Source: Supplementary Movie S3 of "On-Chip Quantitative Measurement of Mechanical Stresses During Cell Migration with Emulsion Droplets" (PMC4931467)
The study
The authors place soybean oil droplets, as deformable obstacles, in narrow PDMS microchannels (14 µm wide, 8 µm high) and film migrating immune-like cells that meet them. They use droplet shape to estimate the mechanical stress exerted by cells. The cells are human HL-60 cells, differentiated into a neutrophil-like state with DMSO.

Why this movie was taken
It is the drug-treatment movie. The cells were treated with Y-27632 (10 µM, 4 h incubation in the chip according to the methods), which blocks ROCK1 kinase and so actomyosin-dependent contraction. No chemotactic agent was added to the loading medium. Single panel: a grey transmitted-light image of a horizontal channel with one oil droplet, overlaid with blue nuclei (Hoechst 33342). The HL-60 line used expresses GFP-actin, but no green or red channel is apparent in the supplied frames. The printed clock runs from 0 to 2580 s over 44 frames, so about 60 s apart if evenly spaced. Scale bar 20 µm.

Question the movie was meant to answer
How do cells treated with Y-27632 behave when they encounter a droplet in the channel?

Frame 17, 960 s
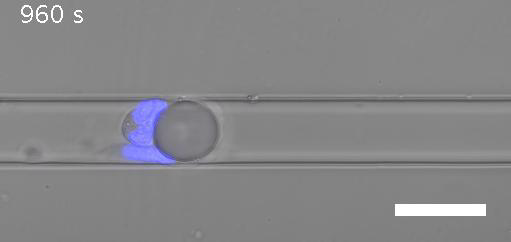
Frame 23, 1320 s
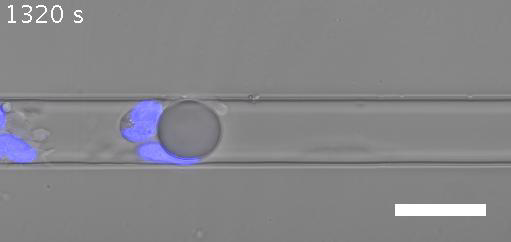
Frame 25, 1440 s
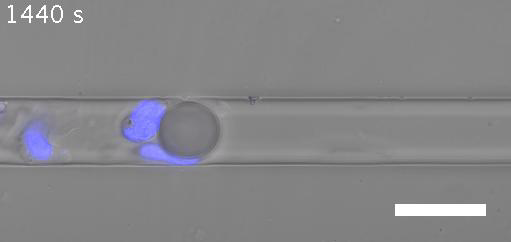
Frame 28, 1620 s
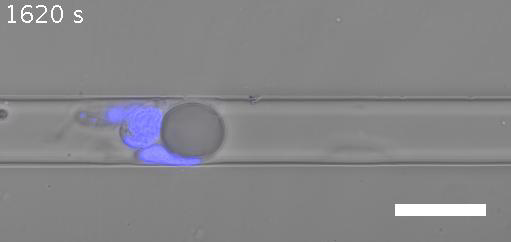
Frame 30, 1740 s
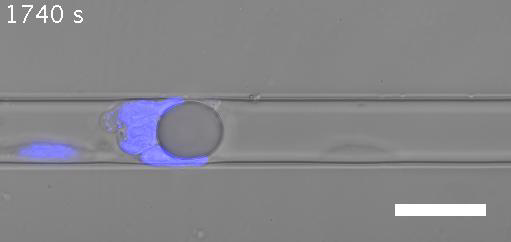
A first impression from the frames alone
Forward protrusion uncouples from nuclear transport, and the nuclear tip falls back as the distant process retreats. Seen: the wall-hugging strip runs out to about 38 µm beyond the oil by 1320 s while the nucleus creeps to a few µm past the droplet's midpoint. From about 1920 s the strip's front slips back and the Hoechst tip withdraws to behind the midpoint over the same few minutes. Known: myosin II contraction helps bring the nucleus through gaps, and Y-27632 lowers it. Inference: the nucleus is held in the gap by tension from the front and recoils when that tension fails. The paired timing in one cell is the most mechanistic lead in the movie. The fourth cell jams behind this nucleus at the same time, so crowding is a competing cause.

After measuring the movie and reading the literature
A stuck nucleus and its long process retreat
In one drug-treated white-blood-cell-like cell, a long process reached far past an oil droplet while the nucleus stuck beside it, and both later fell back within minutes of each other; the process was never seen to move first, but the movie is too slow to say what caused what.

Limits first. This is one cell and one event in the only Y-27632 movie. There is no membrane or actin signal, no cutting and no faster sampling, so neither tension nor its failure can be tested.

What was seen is there. From frame 17 a thin strip leaves the lower corner of the oil and runs along the wall until its front is 36-39 um beyond the droplet. The nuclear tip creeps about 5 um past the droplet's midpoint by frames 31-32 and lies about 4 um behind it at frames 37-38. Focus shifts at frame 33, but frame 26 with similar focus still shows the tip, it is still missing when focus recovers, and the nucleus on the opposite wall persists.

The proposed cause was that the front lets go and the nucleus recoils. If so, the process should go first. It did so in 0 of 13 ways of measuring the nucleus. By Hoechst signal in the gap, the nucleus is half gone at 1905-1916 s and the strip halfway back at 2025-2049 s. By tip position the lead shrinks to 25-100 s, and at low thresholds both start back in the same interval. This last result counts against a clear nucleus-first order. Frames are 60 s apart, so onset order is open and a tether snapping unseen is possible.

Other observations make front tension less needed. The nucleus advanced a second time while the strip's centroid held still, as a third cell arrived; the loss came as a fourth packed in behind. Crowding is my best guess, the cell's own reversal is close behind, and neither was tested. Identity in the pile is uncertain after frame 32.

The uncoupling is not clearly a drug effect. In untreated Movie S1, one event shows a process 30-34 um past the oil with the nuclear tip only at the far edge, and one nucleus that passed goes back. Paired fall-back appeared in 0 of 2 other movies, S2 being only partly measured.

The source paper reports that treated cells stay motile but stuck, not the process or its timing. The nearest paper opened shows T cells lacking myosin IIA with protrusions through and the nucleus stuck; nuclei that enter constrictions without passing are scored in dendritic cells. What remains new is the timing in a single crowded cell, and that is weak.

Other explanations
1. Front failure, then nuclear recoil (first reader; about 20%). For: both go back within minutes and onset may be simultaneous. Against: strip first in 0 of 13 settings; the nucleus also advanced while the front was still. A tether snapping inside one 60 s interval is not excluded.

2. Active reversal of the cell, independent of crowding (about 25%). For: near-simultaneous onset; source text says HL-60 move both ways; one nucleus goes back in S1. Against: coincidence with the fourth cell, in one event only.

3. Focus or plane artefact makes the nuclear loss (about 10%, for the speed of loss rather than the retreat). For: focus shifts at f33-36, exactly then. Against: f26 and f37-38 controls, upper nucleus.

4. The strip is a detached fragment or another object (about 15%, may be true alongside the others). For: no visible tether after f28. Against: emerged from the gap, moves back about 30 px with the nucleus's loss.

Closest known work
Nearest: PMC3777879 (opened). T cells without myosin IIA send protrusions and much cytoplasm through endothelium while the nucleus stays stuck. Same uncoupling; differs in cell, barrier and genetic loss. Left as new: only the timing of fall-back of process and nucleus, in one cell.

PMC4796365 (opened): dendritic cells whose nucleus enters a constriction but which do not pass are scored (nuclear entry in non-passing cells; non-passage time until moving backward). Its methods list 10 uM Y27632 for HL60-derived neutrophils; I did not read that result. Differs: rigid constrictions, and myosin II inhibition did not lower the dendritic-cell passage rate.

PMC11338266 (opened): cancer cells trapped with protrusions through and nucleus outside, without this drug.

PMC6627020 (opened): 'recoil' there is forward re-rounding after a pore, a different event.

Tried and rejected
My own earlier wording 'nucleus leads by about two minutes': narrowed, because the lead by tip position is 25-100 s and threshold dependent. Pure focus artefact for the retreat: rejected by f26 and f37-38. Droplet sliding back: its right edge moves 224 to 228 px over f31-38, so it does not carry the tip back. Stage drift: strip and nucleus are compared within the same frames; debris-based x-shifts change with focus, 2-6 px, versus 30-39 px movements. Droplet tilt toward the wall: fit failed, not tested. Drug-specific front uncoupling: not supported, 1 event in untreated S1 shows a similar process.

